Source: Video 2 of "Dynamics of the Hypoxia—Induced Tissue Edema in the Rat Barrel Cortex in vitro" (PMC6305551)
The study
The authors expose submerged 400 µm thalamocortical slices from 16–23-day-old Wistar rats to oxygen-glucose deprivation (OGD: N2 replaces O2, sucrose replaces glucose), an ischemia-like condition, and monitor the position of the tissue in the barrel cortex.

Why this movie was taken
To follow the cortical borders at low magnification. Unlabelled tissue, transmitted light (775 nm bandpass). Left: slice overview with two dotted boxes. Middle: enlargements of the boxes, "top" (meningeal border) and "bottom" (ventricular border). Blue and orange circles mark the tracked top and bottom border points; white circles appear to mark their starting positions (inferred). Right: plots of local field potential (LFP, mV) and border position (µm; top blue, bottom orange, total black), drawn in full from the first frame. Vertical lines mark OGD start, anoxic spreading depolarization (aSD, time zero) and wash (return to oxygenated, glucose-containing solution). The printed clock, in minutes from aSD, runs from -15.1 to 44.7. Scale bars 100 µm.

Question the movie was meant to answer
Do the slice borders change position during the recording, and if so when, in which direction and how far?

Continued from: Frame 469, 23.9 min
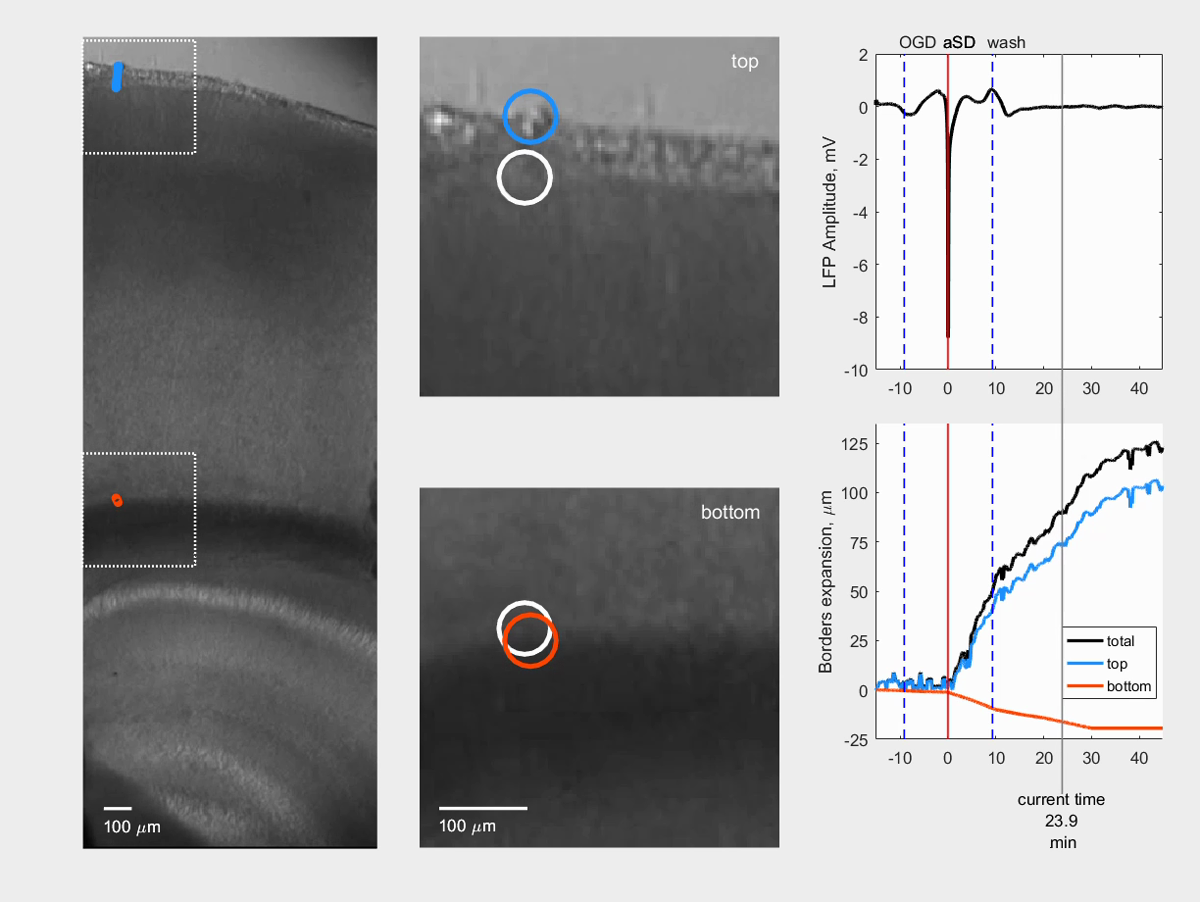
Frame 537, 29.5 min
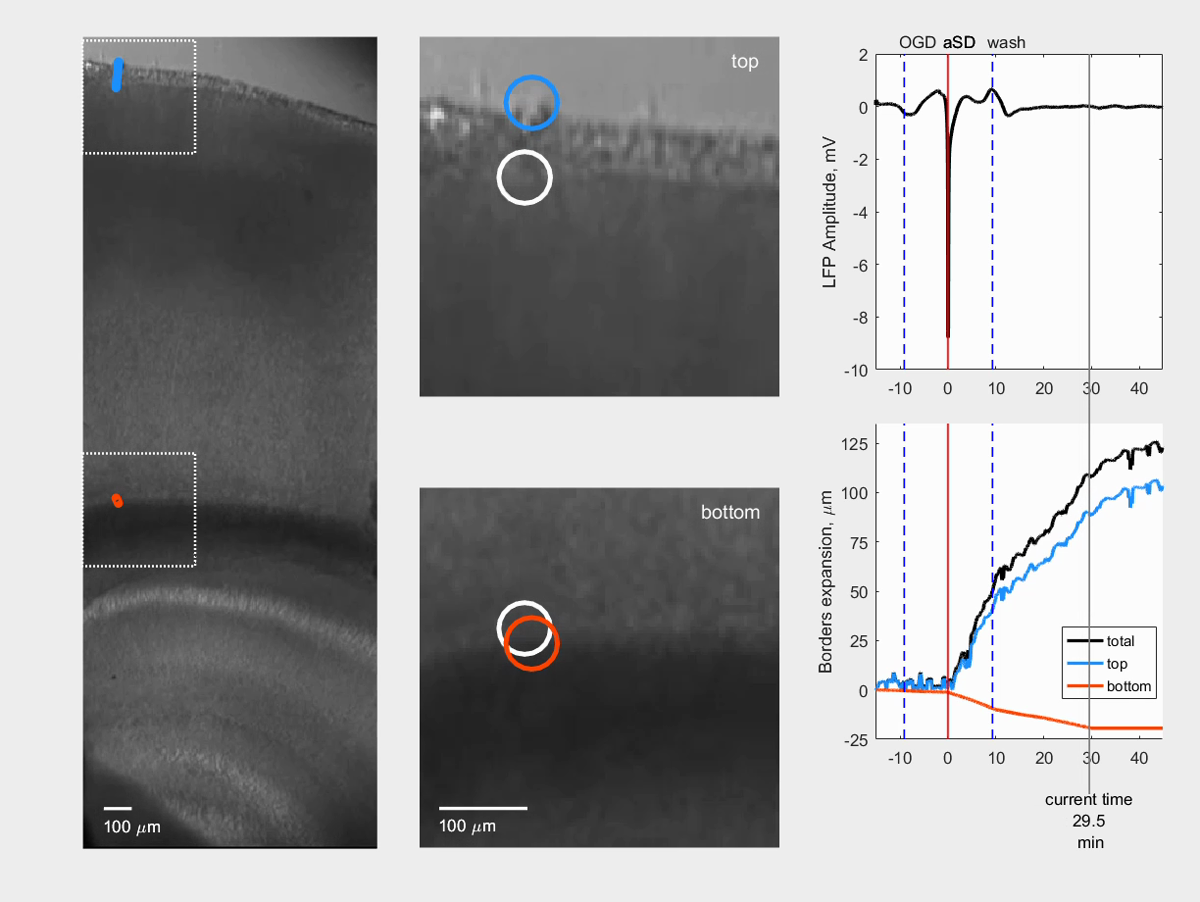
The cortex keeps swelling about 15 to 20 minutes into wash at an unchanged slow pace, so its cells still have not regained volume control. The tracked meningeal point advances by 16 µm, to about 85–90 µm outside its start, but the granular strip on either side gains only about 6–7 µm, or little more than 1 µm/min. The granule under the tracked point juts out beyond its neighbours, so the apparent burst is local and does not show faster water entry. Tissue beside the white matter moves a micrometre at most, and total widening is about 90–100 µm for the strip, near 6%, against 108 µm from the tracked points.

Slow, steady gain fits neurons and glia still leaking in slightly more Na⁺ and Cl⁻ than they pump out, although membrane leak and pumping are not measured.

The LFP stays flat near 0 mV, so no new depolarization wave accompanies this gain. The most superficial layers begin to regain transparency, from nearly 20% to a little over 10% below their pre-OGD level, while the middle layers stay about 15% down. Dendritic beading or swelling may be easing near the surface, but thickening tissue could also change the scattered light.

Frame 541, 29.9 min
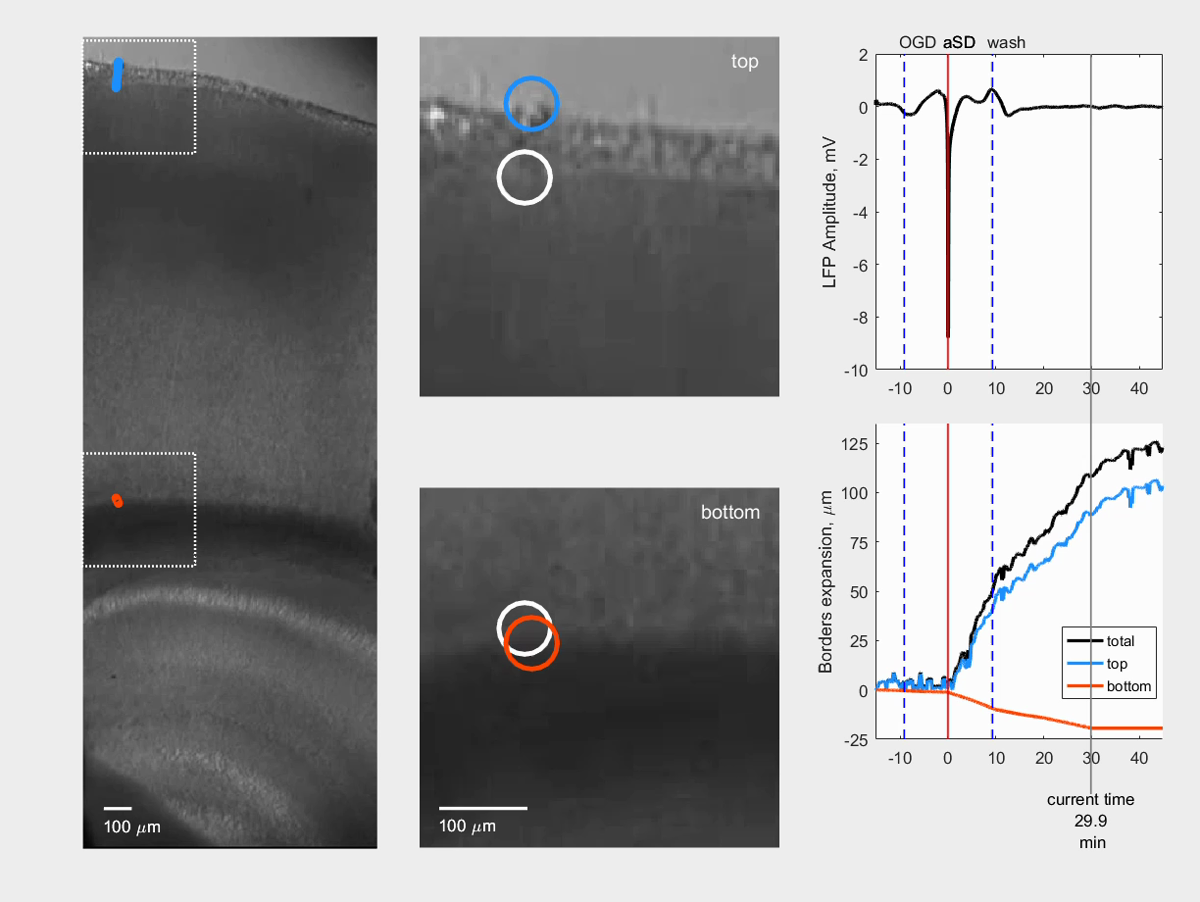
The cortex stays swollen, with no measurable change in width over these roughly 24 seconds, more than 20 minutes into wash. The tracked meningeal point remains about 85–90 µm outside its start, some 5–10 µm ahead of the granular strip beside it, and the slab is still roughly 90–100 µm wider than before OGD. At the strip's recent pace of about 1 µm/min it would gain less than half a micrometre here, below the tracking jitter, so this hold cannot show that water entry has stopped.

The lack of retreat means that neurons and glia have still not shed enough salt and water to shrink the tissue, whatever pumping has resumed. The ventricular trace levels off about now, but its straight segments suggest sparse tracking, and tissue texture beside the white matter had already nearly stopped moving several minutes earlier, so the timing of that stop is uncertain. The LFP stays flat near 0 mV, and the slice's brightness varies together with the bath, giving no evidence of new depolarization over so short a time.

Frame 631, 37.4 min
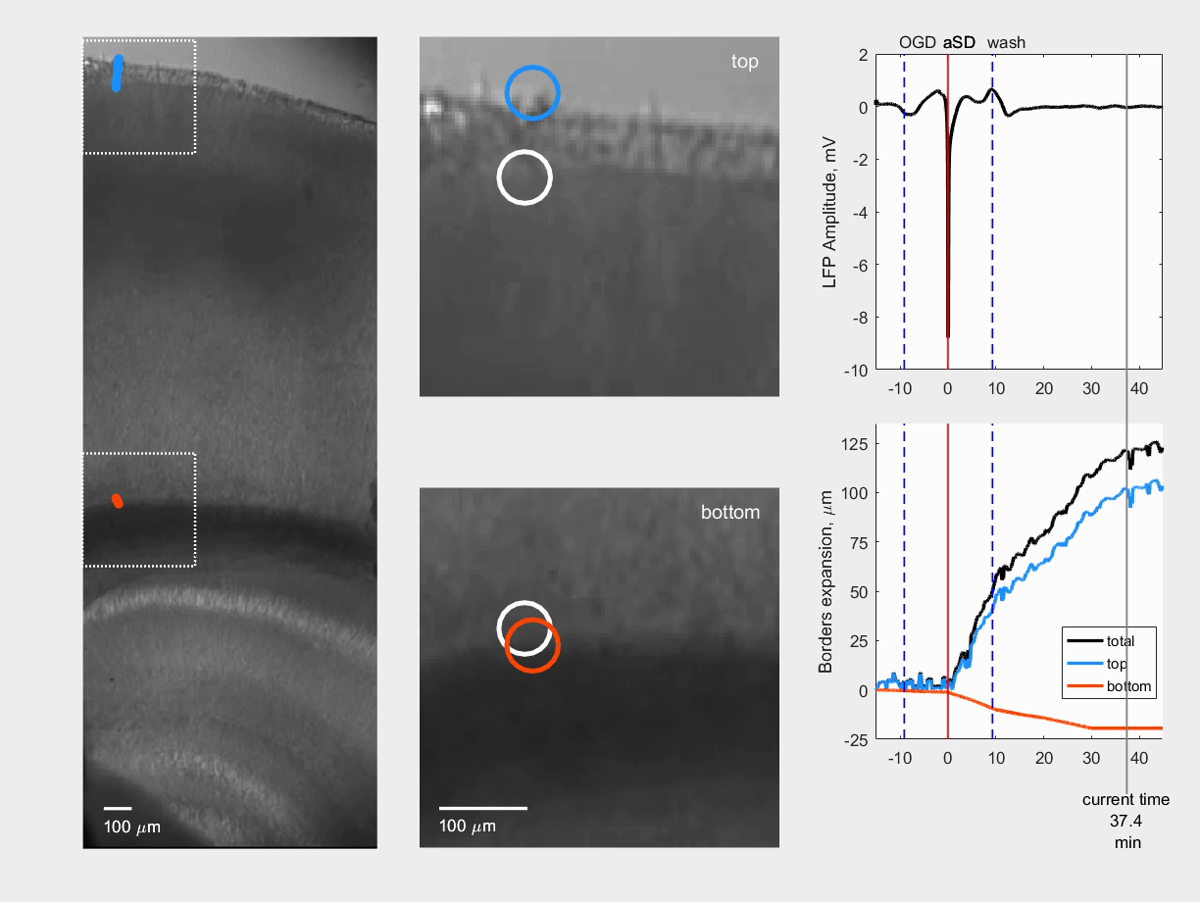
The cortex is still swelling about 28 minutes into wash, at the same slow pace as before, so water entry continues without giving way to recovery. The tracked meningeal point advances by about 12 µm, with a pause near 34 min, to roughly 100 µm outside its start. The granular strip moves more evenly, gaining about 7–8 µm, or 1 µm/min, to some 83–89 µm. Tissue beside the white matter gains about a micrometre at most. Total widening is thus near 100–108 µm for the strip, about 7%, and about 121 µm from the tracked points.

The expansion is now nearly all toward the meninges, where open bath offers the least resistance. Neurons and glia may be nearing the osmotic limit set by run-down Na⁺ and Cl⁻ gradients and trapped anions, or the stretched tissue may be resisting. Partial pump recovery could also contribute, but nothing here shows cells losing water.

The LFP stays flat near 0 mV. Superficial layers brighten further, to within about 8% of their pre-OGD transparency, but the middle layers stay about 15% darker. In similar slices, L2/3 neurons survive OGD better than L4 neurons (PMC7643106), which could contribute to this layer difference.

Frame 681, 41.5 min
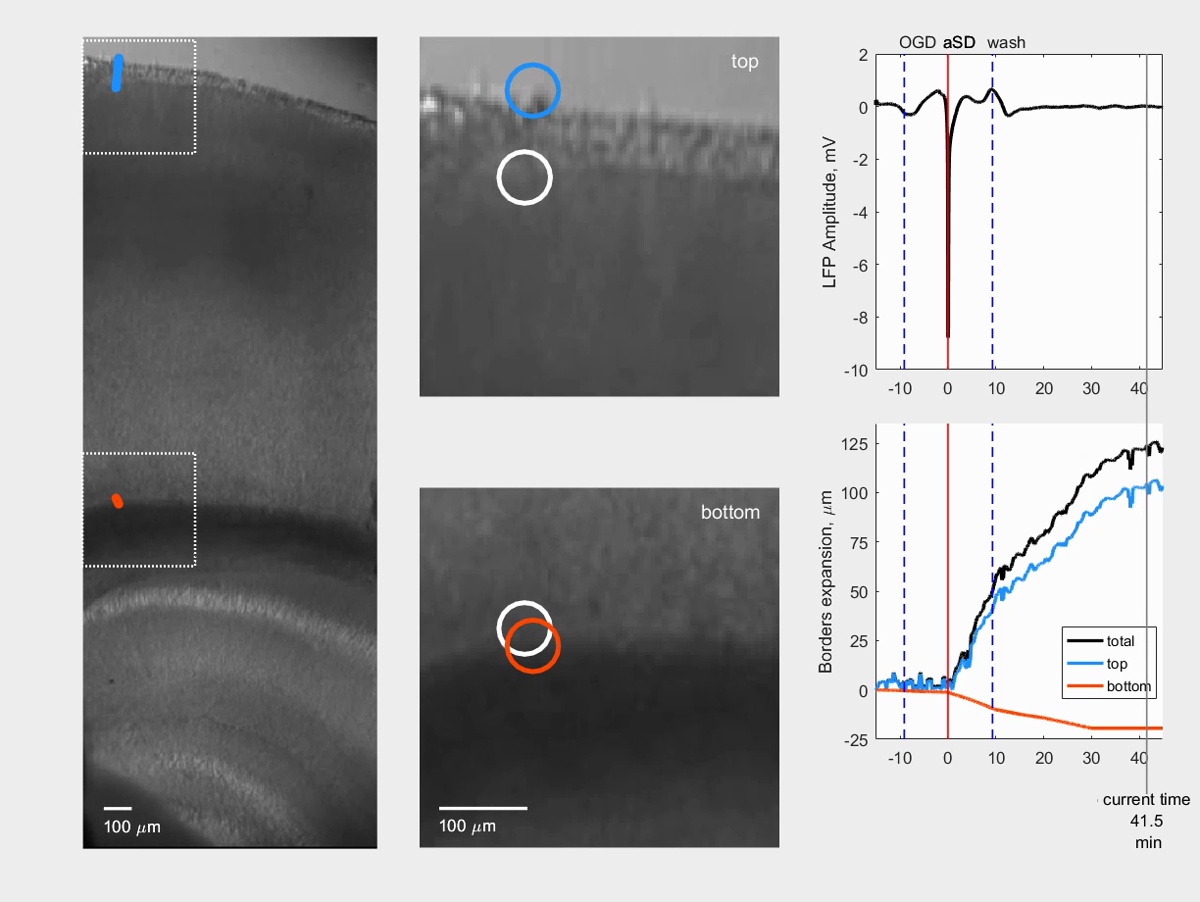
The cortex has nearly stopped swelling about 32 minutes into wash, but it keeps the water it gained. The meningeal point drops back by several micrometres near 38 min, recovers by 38.9 min and ends roughly 100–103 µm outside its start. The granular strip does not retreat with the drop, which makes a tracking slip likelier than cells shedding and regaining water. Instead it creeps outward by about 2 µm in four minutes, half its earlier pace, while tissue beside the white matter stays in place. Total widening is about 100–110 µm for the strip, near 7%, and 123 µm from the tracked points.

Salt and water entry now only slightly exceed whatever opposes them: run-down ion gradients, stiff stretched tissue or partly restored pumping. Retained width argues against effective volume recovery, though it cannot show whether individual neurons or glia survive. The LFP stays flat near 0 mV. The superficial layers have regained most of their pre-OGD transparency but the middle layers remain clearly darker, so optical recovery is partial and does not bring shrinkage with it.

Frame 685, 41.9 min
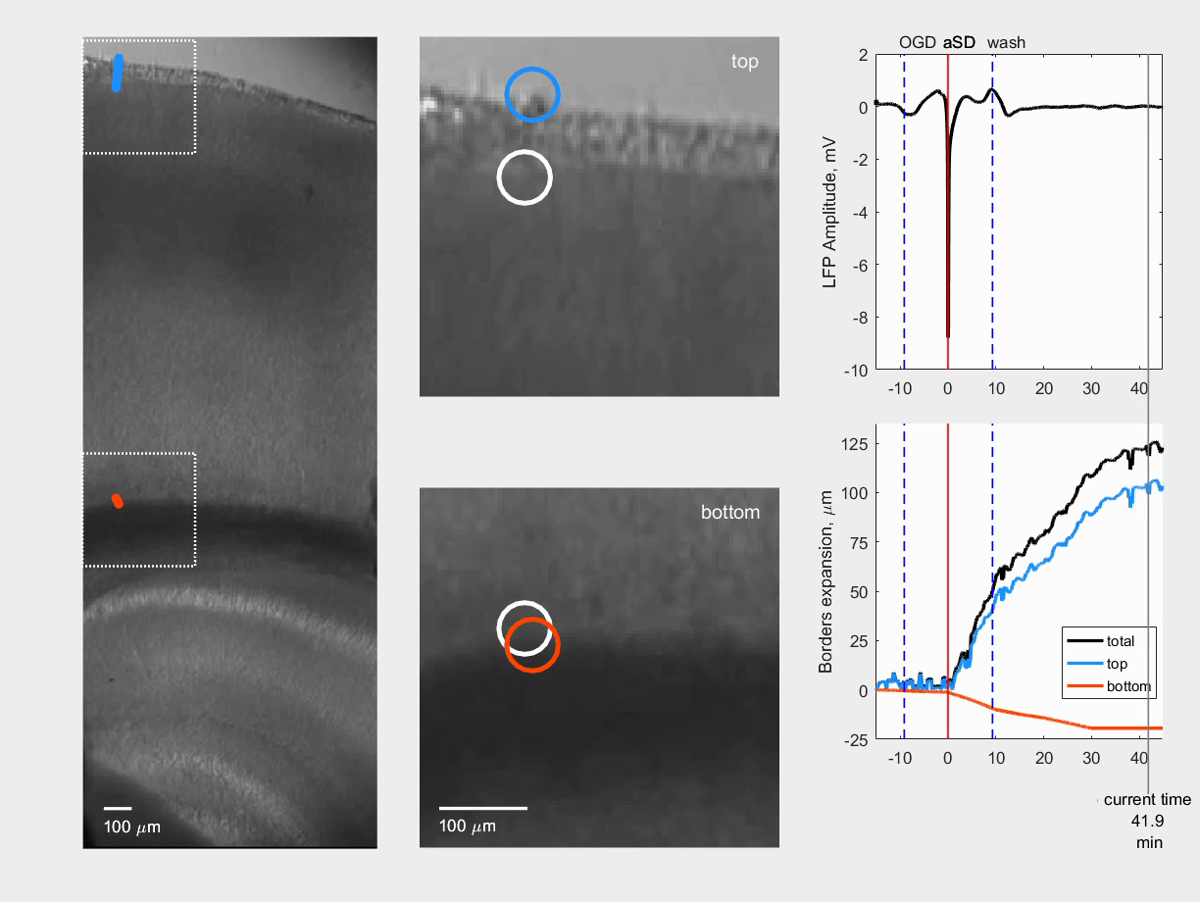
The cortex stays swollen, with no demonstrable loss of width over these roughly 24 seconds, nearly 33 minutes into wash. The tracked meningeal point slips about 4–5 µm back toward the cortex by 41.7 min and stays there at 41.9 min. The granular strip and its bright granules do not retreat with it, and the ventricular side holds. A step this small and abrupt matches earlier tracking jitter, so it is not good evidence that neurons and glia are now shedding salt and water.

Water entry and whatever opposes it therefore remain roughly balanced, with the strip still leaving the cortex about 7% wider than before OGD. The LFP stays flat near 0 mV, so no new mass depolarization accompanies the slip, and the middle layers remain darker than before OGD while the superficial layers do not visibly change.

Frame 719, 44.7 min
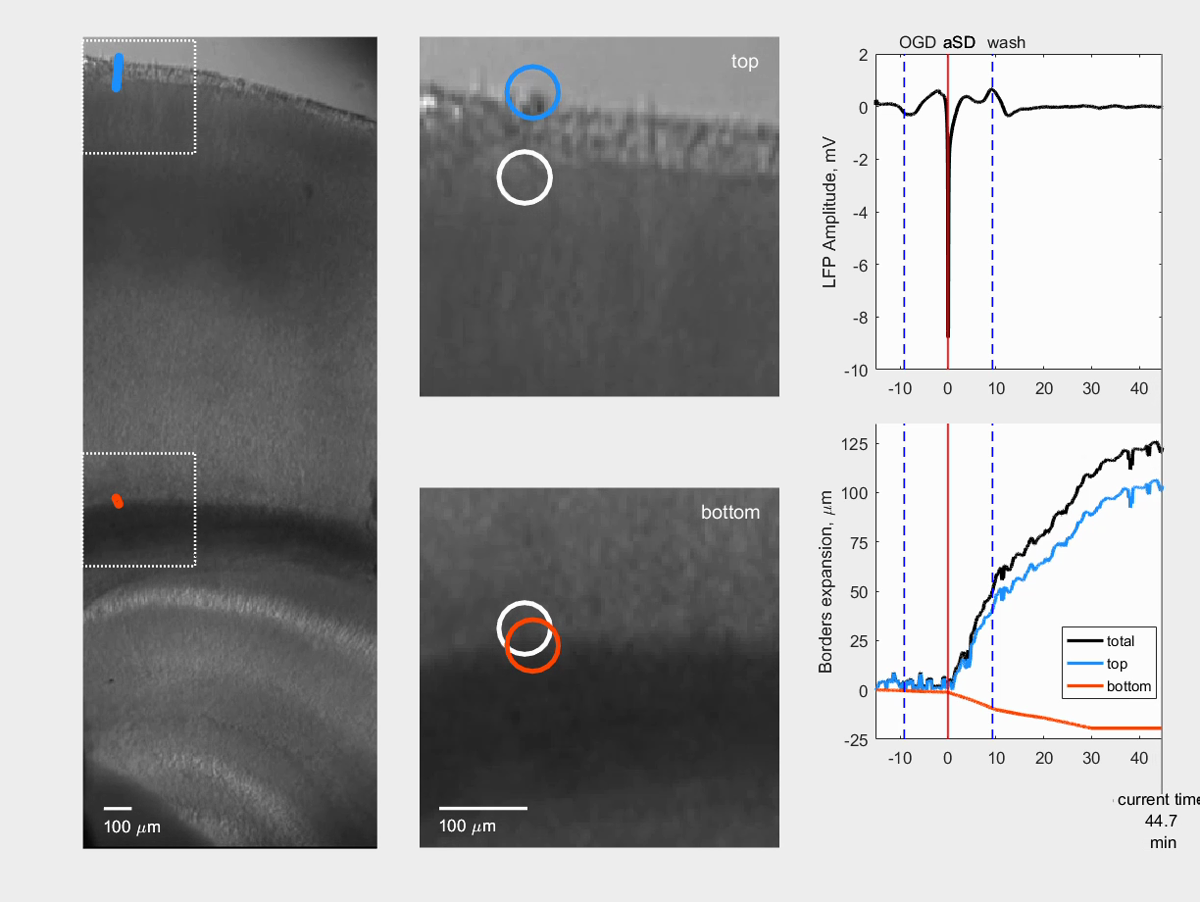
The cortex ends the recording swollen and still creeping wider, more than 35 minutes into wash, with no shrinkage to show that neurons and glia have regained volume control. The meningeal point recovers by 42.4 min from its earlier slip, reaches about 100–105 µm outside its start, then falls back a few micrometres by 44.7 min. The granular strip shows no matching retreat: it gains another 2–3 µm, to about 87–93 µm. Total widening is about 105–110 µm for the strip, near 7%, and 120–125 µm from the tracked points, approaching a plateau without quite reaching it.

Through the recording, measurable expansion followed aSD rather than OGD onset, pushed both borders outward, mainly toward the meninges, and outlasted energy deprivation. That order points to collapse of ion gradients, with net Na⁺, Cl⁻ and water uptake, as the probable trigger. The slowing may reflect a new osmotic balance, tissue resistance or partial pumping. The flat LFP shows no new depolarization. Superficial layers end within about 6% of their pre-OGD transparency while the middle layers stay about 13% darker, so optical recovery is partial and differs by layer, and cell survival remains unmeasured.

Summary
This rat cortical slice keeps its volume while ATP-fuelled pumps offset Na⁺ and Cl⁻ leak into neurons and glia. From -15.1 min through OGD onset (about -9.2 min) to just before aSD its borders hold; tracking wobbles by up to 8 µm, but the granular strip moves no more than a micrometre or two. Transparency creeps up by a few percent during OGD. Near time zero two fronts of increased light transmission enter from opposite sides, lead in the granular layer at 1.6–1.9 mm/min and merge as the LFP drops to nearly -9 mV, fitting mass depolarization and loss of ion gradients. A separate brightening crosses the probable hippocampus by 4 min. The meningeal border starts outward at about 1 min, at 4–5 µm/min, reaching nearly 60 µm of widening by 11 min. Expansion continues in oxygenated, glucose-containing solution, slowing smoothly to 0.5–1 µm/min. Cells probably took up Na⁺, Cl⁻ and bath water faster than injured pumps could expel salt. Upper and middle layers darken below their pre-OGD level; only the superficial layers largely recover. The near-flat late LFP shows no second wave, but ATP, ions, cell volume and survival were not measured.

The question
Yes. The borders hold until aSD, then move apart, so the cortex widens rather than slides. By 44.7 min the tracked meningeal point is about 100–105 µm out in the bath and the plotted ventricular border about 19 µm the opposite way, roughly 8% of cortical width. The granular strip beside that point moves 87–93 µm and tissue beside the white matter about 16 µm, so about 7% is safer. Frames at -15.1 and -4.46 min show the stable state, and those at 4.2, 11, 29.5 and 44.7 min the expansion, without recovery during wash. The movie answers clearly for timing and direction, and to within about 10 µm for meningeal distance. It answers only partly for ventricular distance: the circle drawn there moves by one-fifth of the meningeal circle's displacement, jitter included, so it is not an independent measurement, although tissue texture confirms the direction and approximate size. This is one slice with one point per border, and the cause remains inferred.

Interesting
First, radial streaks in the upper layers, perhaps penetrating vessels or apical dendrite bundles, are distinct until aSD, lose about two-thirds of their contrast by 4.5 min and are nearly gone by 9 min. Swelling may have evened out refractive index or compressed these structures. The loss is clear, but its cause is uncertain because thickening could shift focus. Two-photon z-stacks of labelled vessels and dendrites would test this.

Second, curved bands in the probable hippocampus brighten by 20–40% between about 1 and 4.5 min, starting on one side, and remain brighter at 44.7 min. The white matter brightens little, so this is probably a separate depolarization; delayed hippocampal waves are known in such slices (PMC5736969). I am confident of the change, less so of anatomy or mechanism. Hippocampal LFP recordings with post-hoc staining would test it.

Third, expansion continues through more than 35 minutes of wash with little LFP change, suggesting persistent salt loading separate from the wave. I am confident of the persistence, but not of where the water lies. Extracellular-space measurements (TMA⁺ diffusion), Na⁺ imaging and low-Cl⁻ solution could test it.

